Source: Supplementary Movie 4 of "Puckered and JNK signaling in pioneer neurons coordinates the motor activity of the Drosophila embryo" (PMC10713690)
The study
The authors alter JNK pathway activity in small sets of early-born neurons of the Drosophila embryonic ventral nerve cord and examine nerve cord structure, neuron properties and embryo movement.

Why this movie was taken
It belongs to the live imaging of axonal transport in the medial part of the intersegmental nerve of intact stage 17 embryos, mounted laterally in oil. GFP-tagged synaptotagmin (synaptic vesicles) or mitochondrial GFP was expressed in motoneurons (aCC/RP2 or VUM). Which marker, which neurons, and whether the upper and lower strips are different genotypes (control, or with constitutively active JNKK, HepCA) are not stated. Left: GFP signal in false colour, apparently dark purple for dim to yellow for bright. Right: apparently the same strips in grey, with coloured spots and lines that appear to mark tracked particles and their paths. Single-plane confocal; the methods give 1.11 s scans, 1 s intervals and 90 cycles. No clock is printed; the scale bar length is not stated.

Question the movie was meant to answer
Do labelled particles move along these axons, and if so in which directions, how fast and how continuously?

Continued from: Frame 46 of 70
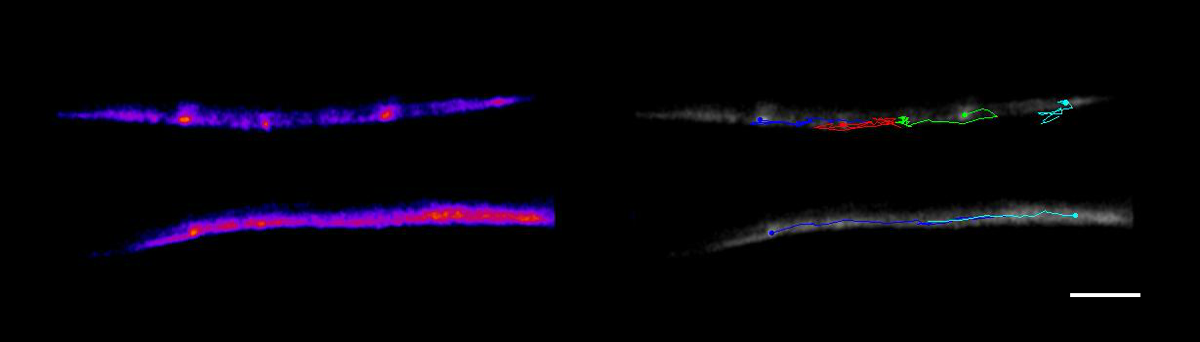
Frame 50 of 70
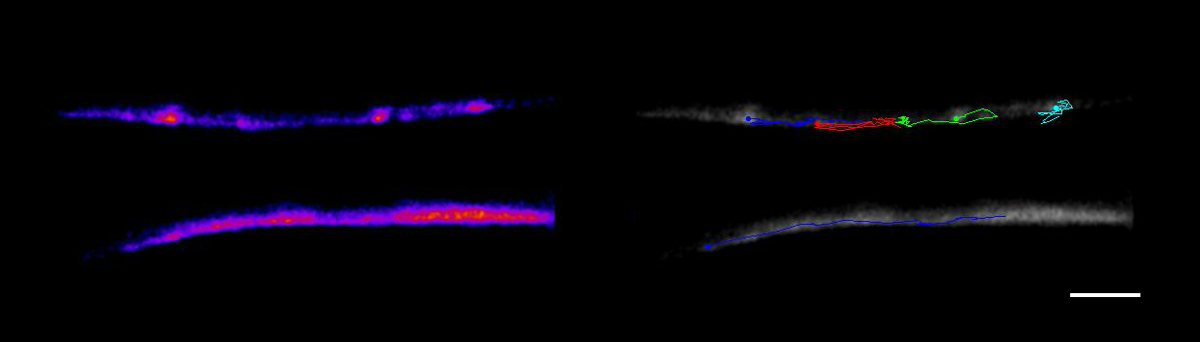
The lower nerve's brightest focus restarts after its stall and makes another long motor-driven run. It gains about 0.9 of a scale bar in its original direction over four steps, slowing only in the third. The focus dims as it approaches the fading end, where the axons probably leave the focal plane. The track of its former neighbour ends at once inside the enriched patch, where no separate focus could be followed. Behind the runner, a compact untracked focus stays almost still, which weakens my suggestion of a second carrier following; it may be paused or held cargo.

In the upper nerve, the small carrier resumes its run away from the accumulation, gaining about a quarter of a scale bar in three steps while the large carrier holds still. Local motors must therefore act on it, supporting the view that its earlier turn-back was passive. The bright focus at the opposite end slides about a third of a scale bar toward the accumulation, which shifts only a tenth, so slow transport or uneven tissue relaxation acts there. In the last step all four tracked particles shift the same way, so tissue movement probably contributes; the large carrier moves furthest, through uneven stretch or a short run.

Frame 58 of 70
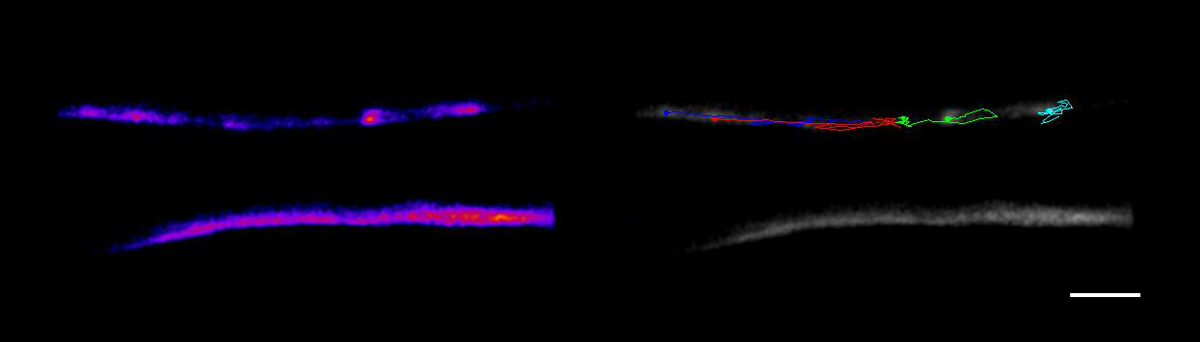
Motors are now driving both upper-nerve carriers along the axon in the same direction, toward the fading far end. The large carrier covers about 1.2 scale bars, with one brief hesitation. The small carrier runs continuously, gaining between a tenth and just under a third of a scale bar in every step to a total of nearly 1.5. The accumulation they left and the end particle hardly shift, so whole-nerve drift cannot explain these runs. Simple stretching also fits poorly, because it would carry the more distant large carrier farther, yet the small one narrows the gap between them from about one scale bar to 0.7. Probably the same motor type now dominates on both, at different speeds.

Both carriers dim late, probably through focus loss near the nerve's end. The axon between them and the accumulation also dims by about a quarter, while the lower nerve's enriched stretch loses less than a tenth; focal tilt or departing carriers could explain this.

In the lower nerve, the brightest focus's track ends at once where the axons fade, most likely because it left focus. An untracked compact focus in the middle of that nerve then appears to move about half a scale bar in the same direction over three steps before vanishing, so transport there probably continues in part unseen.

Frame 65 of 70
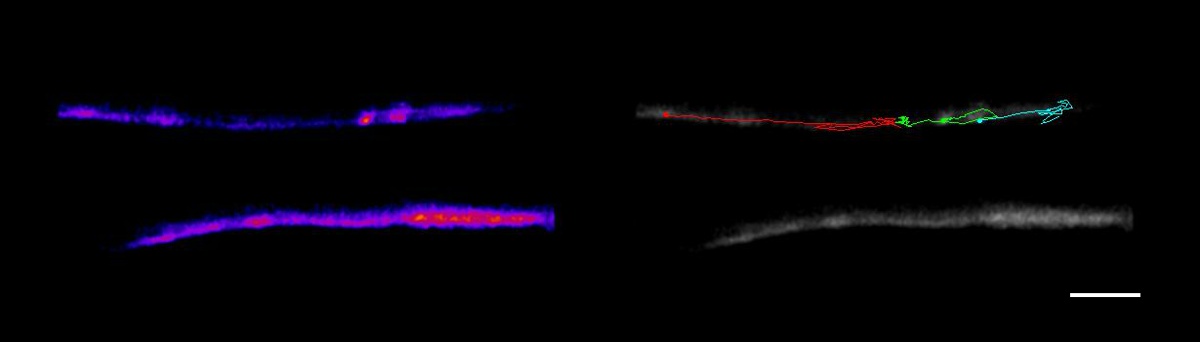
The upper nerve's end particle, until now mostly carried with the tissue, makes a sustained motor-driven run. It starts slowly, speeds up after two steps, then keeps a fairly even pace, covering about one scale bar toward the accumulation, which moves less than a tenth. Their gap shrinks from about 1.4 scale bars to less than half, so drift cannot explain the run; the particle was transport-competent cargo, held or idle earlier.

The small carrier continues toward the opposite end, gaining about 0.7 of a scale bar in modest, steady steps. The large carrier's track ends where the nerve fades, probably through focus loss. All three upper-nerve runners have thus recently travelled the same way, so one motor direction seems to dominate there, though whether it is anterograde remains unknown. The accumulation stays behind, consistent with anchoring.

The lower nerve's enriched stretch keeps rearranging its foci without resolvable net transport, and no particle is tracked there.

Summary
In each nerve, a few motor axons carry GFP-tagged cargo between cell body and terminal, probably on kinesin and dynein. Times are in frames, since no clock is printed; frames 1–6 and 65–70 are repeated stills.

By frame 9, carriers in both nerves were moving beside nearly stationary neighbours, some in opposite directions. Runs and pauses alternated independently: the lower leading carrier covered about 1.6 scale bars during frames 6–18, paused, then ran again (28–34), while most other cargo was held between frames 22 and 30. The lower nerve's brightest focus ran during frames 33–38, stalled, and ran again with brief slowing until frame 50.

In the upper nerve, a small carrier crept to the bright accumulation, overlapped it (frame 25 and again 29–30), and was separate again by frame 31. Embryo movement then displaced that nerve (about frames 38–46), making its shifts mostly passive. Afterwards, two upper carriers ran the same way (50–58), and an end particle followed (58–65), while the accumulation hardly moved. The lower nerve's enriched stretch persisted throughout. Cargo was therefore mobile, idle or held, and individual particles could switch states.

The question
The movie answers partly. Particles clearly move: the lower brightest focus runs through an otherwise stationary nerve (33–38), and carriers leave a nearly stationary accumulation in the upper nerve (9–16, 50–65), so drift cannot explain everything. Direction is uneven. Within each nerve, every long run with a resolved focus goes toward the same end. Opposite movement is shorter or slower, as in the small carrier's creep to the accumulation, or rests on marked tracks with a faint focus (lower nerve, 6–18) or none that stands out (lower nerve, 32–46). Anterograde and retrograde cannot be assigned because neither cord end is identified.

Movement is discontinuous, with pauses (22–30) between runs. Active steps of resolved foci are mostly a tenth to a third of a scale bar per frame. True speeds need the scale and frame interval. Frames 38–46 say little about upper-nerve transport. The upper nerve loses about two thirds of its total signal and the lower about two fifths, so bleaching and focus loss, besides crowding and possible tracking switches, limit the rest. In fly larval motor axons, active Hep can lower the static share of vesicles (PMC12772503), but with marker and genotypes unstated, these strips cannot test a HepCA effect.

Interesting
1. The upper accumulation stays compact while a carrier reaches it, overlaps and leaves. It may be anchored cargo that others briefly contact. Docked mitochondria are known in embryonic Drosophila motor axons (PMC3823856). Confidence in its low motility is moderate; in anchoring, low. Two-colour imaging with microtubules, a defined marker and longer recording could test this.

2. The lower enriched stretch keeps most of its signal from frames 6 to 65 while its foci rearrange. It could be a reservoir with balanced entry and exit, or simply more axons in focus. Confidence is low. Photoconverting cargo there and taking z-stacks would distinguish these.

3. After the embryo displaced the upper nerve, three particles made long runs in one direction. Mechanical or activity-related signals might release paused cargo, but two of these carriers had already run the same way earlier, so this may be chance. Confidence is very low, with one episode. Comparing many spontaneous movements with paralysed embryos, correcting for tissue motion, would test it.

